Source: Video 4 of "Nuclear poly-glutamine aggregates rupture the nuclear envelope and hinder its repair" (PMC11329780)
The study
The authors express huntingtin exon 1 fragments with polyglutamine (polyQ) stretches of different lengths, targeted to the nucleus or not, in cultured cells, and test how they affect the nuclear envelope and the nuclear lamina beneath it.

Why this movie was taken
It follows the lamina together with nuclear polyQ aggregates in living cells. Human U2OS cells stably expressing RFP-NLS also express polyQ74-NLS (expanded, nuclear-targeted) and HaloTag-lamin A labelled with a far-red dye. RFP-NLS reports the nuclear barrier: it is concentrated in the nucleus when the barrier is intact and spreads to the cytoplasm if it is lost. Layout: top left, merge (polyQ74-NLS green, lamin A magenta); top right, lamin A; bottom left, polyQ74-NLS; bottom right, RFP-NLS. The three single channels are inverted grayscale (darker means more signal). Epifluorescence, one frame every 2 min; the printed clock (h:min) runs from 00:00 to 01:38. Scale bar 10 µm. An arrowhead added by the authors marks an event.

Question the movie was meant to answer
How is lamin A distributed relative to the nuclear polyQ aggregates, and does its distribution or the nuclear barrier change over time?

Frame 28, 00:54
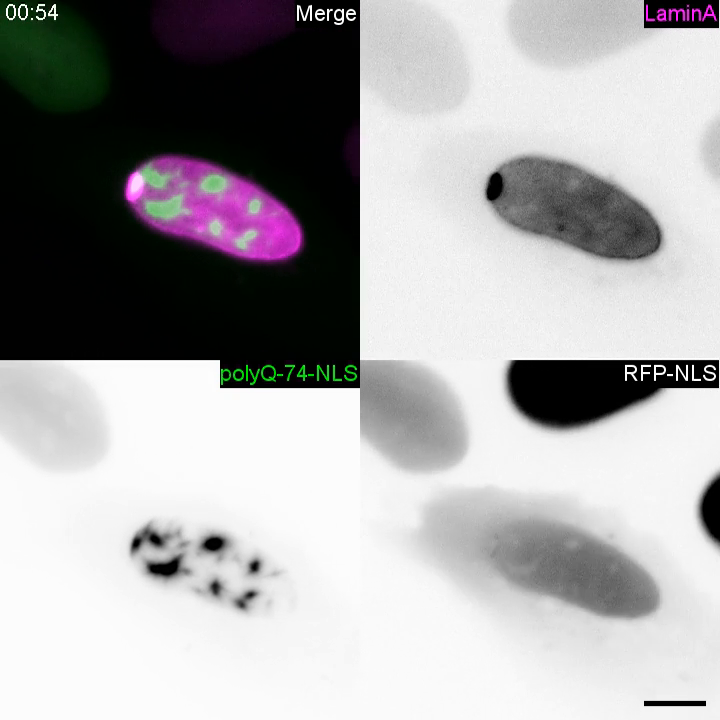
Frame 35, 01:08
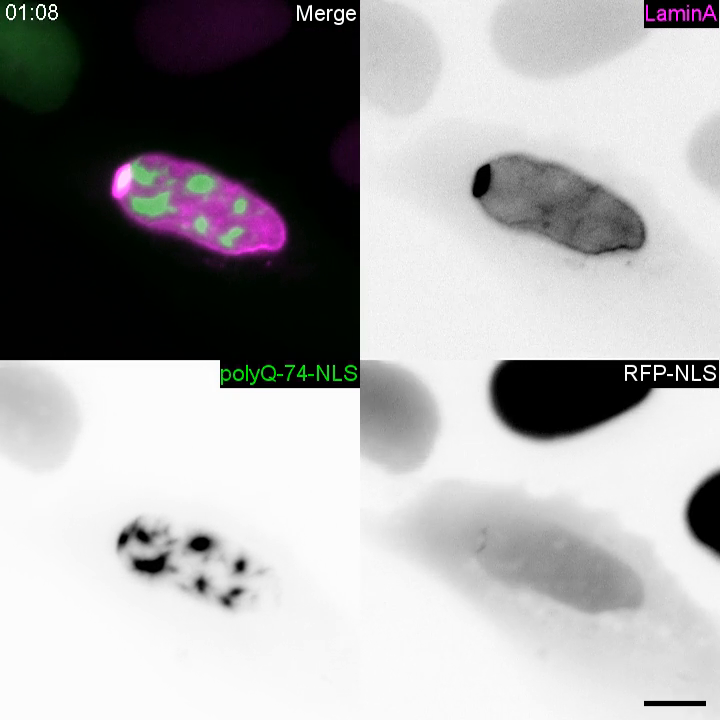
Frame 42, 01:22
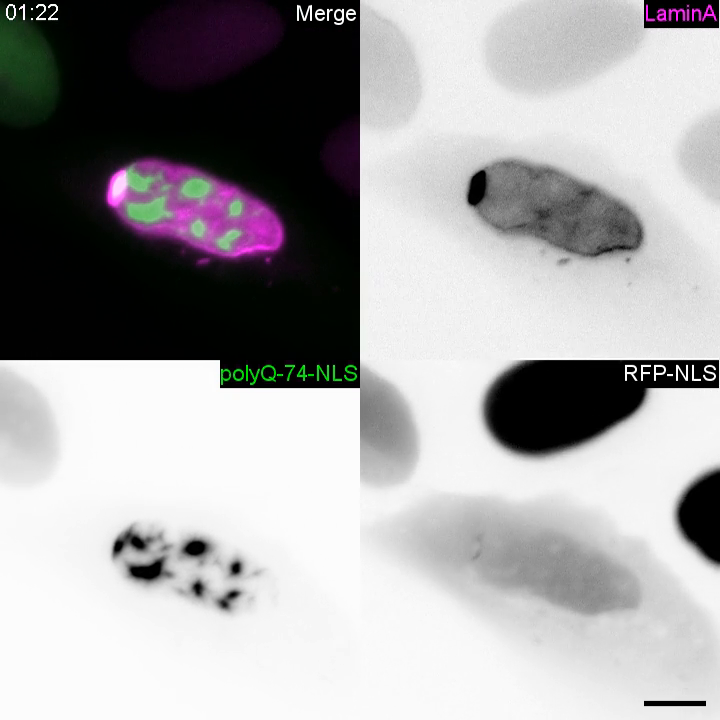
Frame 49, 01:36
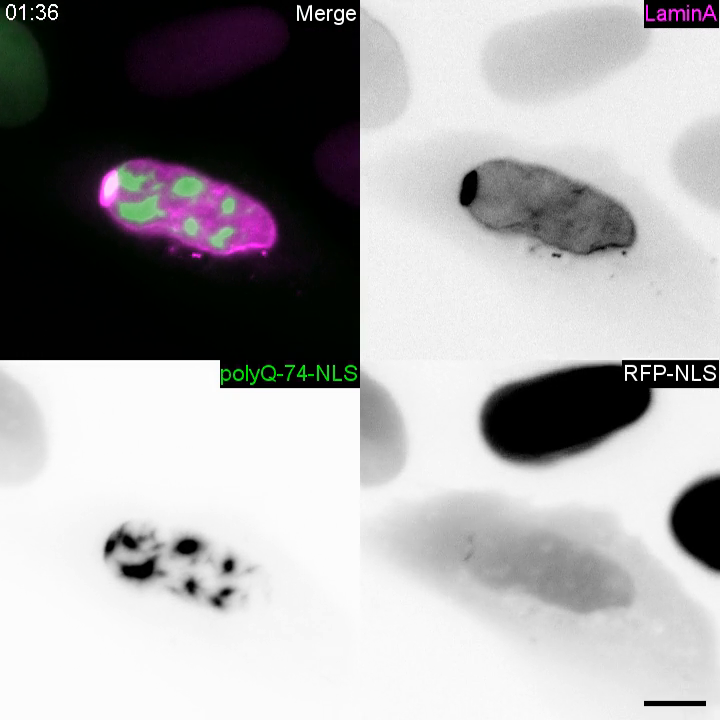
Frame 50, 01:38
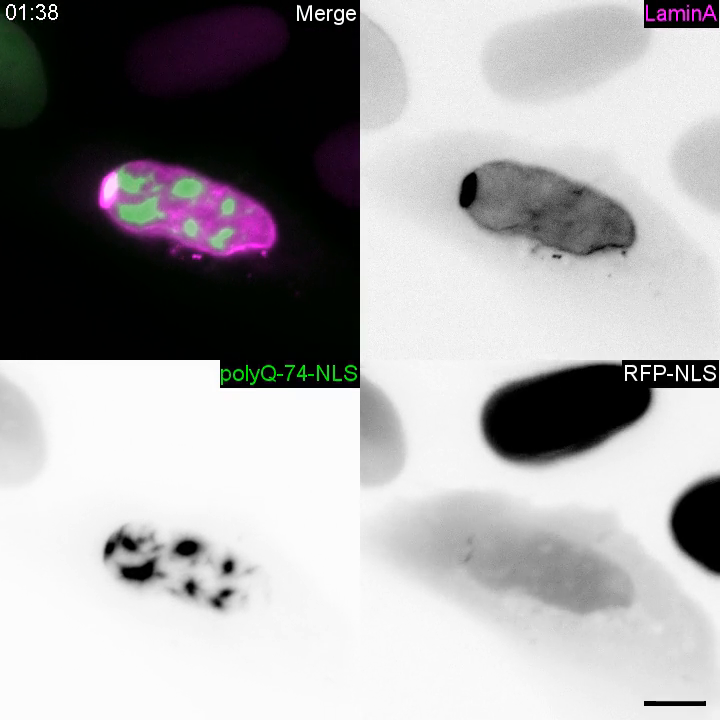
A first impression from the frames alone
RFP-NLS is held in thin streaks at the breach for at least 44 min while the rest equilibrates. Seen: from the first post-rupture frame, one or two short RFP-NLS streaks, denser than both nucleoplasm and cytoplasm, stand at the ruptured pole, travel with it and persist to 01:38. None is distinguishable there before rupture, although the bright nuclear RFP-NLS could hide them. The plaque is a solid oval, so simple bleed-through from lamin A should give an oval rather than thin streaks. Inference: a freely diffusing reporter must be trapped or bound. Candidates are folded or stacked membrane enclosing nucleoplasm, RFP-NLS with importins on fibrils or exposed chromatin, or RFP-NLS caught in the dense lamin. Trapped import cargo or membrane whorls at a lasting breach would bear on why repair fails.

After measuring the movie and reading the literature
Streaks at the breach are probably lamin bleed-through
In one ruptured nucleus, thin dark streaks do appear in the channel of the nuclear-barrier reporter, but they have the same two-lobed shape as the very bright lamin A scar at that spot, so they are most likely lamin signal leaking into the wrong colour channel and not trapped reporter.

The test that would decide this, JF646-lamin A alone viewed in the RFP channel, is not available, and the one internal calibration I could run was borderline. What follows concerns one rupture in one cell.

When this nucleus ruptures at 00:54, RFP-NLS floods the cytoplasm and lamin A piles up at the left pole beside a polyQ aggregate. Two short dark streaks remain there in RFP. They are real: present in 23 of 23 frames, 25-41 grey levels above background against local noise of 2-3, travelling with the plaque, and printed, unmarked, in Fig. 2F.

The first reader rejected bleed-through because the plaque is a solid oval and the streaks are thin. That premise fails. The movie's lamin panel is clipped; contrast-adjusted Fig. 2G shows the scar as a small upper lobe, a stronger lower lobe, a nuclear-side bridge and a notch at the aggregate. The RFP streaks have the same layout, lobes 2.9 um apart with upper/lower 0.64 and valley/lower 0.40, against about 3 um, 0.58 and 0.28 read by eye from the lamin plot. They grow from 21 to 35 grey levels while nucleoplasmic RFP falls from 130 to 93.

The study has a leak of this kind. With far-red Mitoview 633, mitochondria are plain in the panels marked RFP-NLS*, and Methods say this dye shows some fluorescence in the RFP channel. Lamin A here carried another far-red dye, JF646, on a widefield system with an mCherry filter. Two lamin A/RFP-NLS cells with weaker scars show no RFP excess. Video 2, without far-red lamin, shows no streak at its rupture edge: contrast 0.07-0.10 against 0.15-0.20.

Against this, a bright cytosolic lamin A rod gave RFP contrast of only 0.94 (SEM 0.43), at the edge of the null (97.5th percentile 0.98), and about zero in the last four frames. Far-red cGAS in Fig. 2D gives no obvious leak either, with another fluorophore. And a protein truly held in the scar would also copy its shape.

Seen: the streaks, their persistence and their match to the scar. Untested: their spectral origin. I put bleed-through at about 85% and real retention in the scar at about 10%. The nearest paper opened, PMC9617480, describes lamin plaques with reporter loss, not retention. The movie should not be used as evidence of trapped import cargo or of why repair fails.

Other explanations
1) RFP-NLS really concentrated in the lamin scar (bound, or caught in dense lamin/chromatin): about 10%. For: it also predicts the lamin shape; the rod gave no clear leak. Against: excess rises while free RFP falls; absent at weaker scars and in V2. Pixels here cannot separate it from bleed-through.
2) Folded or stacked membrane enclosing nucleoplasm: about 4%. For: the paper reports membrane deformation near rupture sites. Against: no reason to copy lamin A's lobes and bridge; no membrane marker.
3) RFP-NLS with importins on polyQ fibrils: about 1%. Against: the streaks skirt the aggregate; correlation with polyQ inside the plaque -0.39 to -0.04.
4) Noise or compression: rejected; 23 of 23 frames at about ten times local SD, and printed in Fig. 2F.
5) PolyQ bleed-through: rejected; aggregates are light in RFP.

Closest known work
PMC11329780 (source; passages read, figures viewed): same cell and scar with an aggregate-shaped gap, plus a stated far-red-to-RFP leak for Mitoview 633. Differs only in not applying this to JF646-lamin A.
PMC9617480 (opened, passages only): green-labelled A-type lamins accumulate at laser-induced ruptures while NLS-sfCherry leaves the nucleus; no reporter retention described in the passages read; different rupture cause and lamin colour.
PMC8909658, PMC9458464 (abstracts only; not opened): BAF-dependent A-type lamin recruitment to ruptures.
A search for NLS-reporter retention at ruptures gave no match. Nothing biological is left as new; what remains is a caution about reading this RFP panel.

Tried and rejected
Linear leak calibration on lamin rim and folds: slope about 0.11 but confounded, since the RFP nuclear edge lies on the lamin rim. First automatic rod test jumped between objects, not used; repeated with local search and a cytosol null: borderline. First V2 mask excluded the nuclear edge, so a window over the rupture edge was added; f96 there is the authors' arrowhead and is ignored. Neighbour nucleus as bleaching control: it moves out of the window. Unclipping the scar from the movie: impossible. Search for JF646/mCherry crosstalk: no usable measurement.

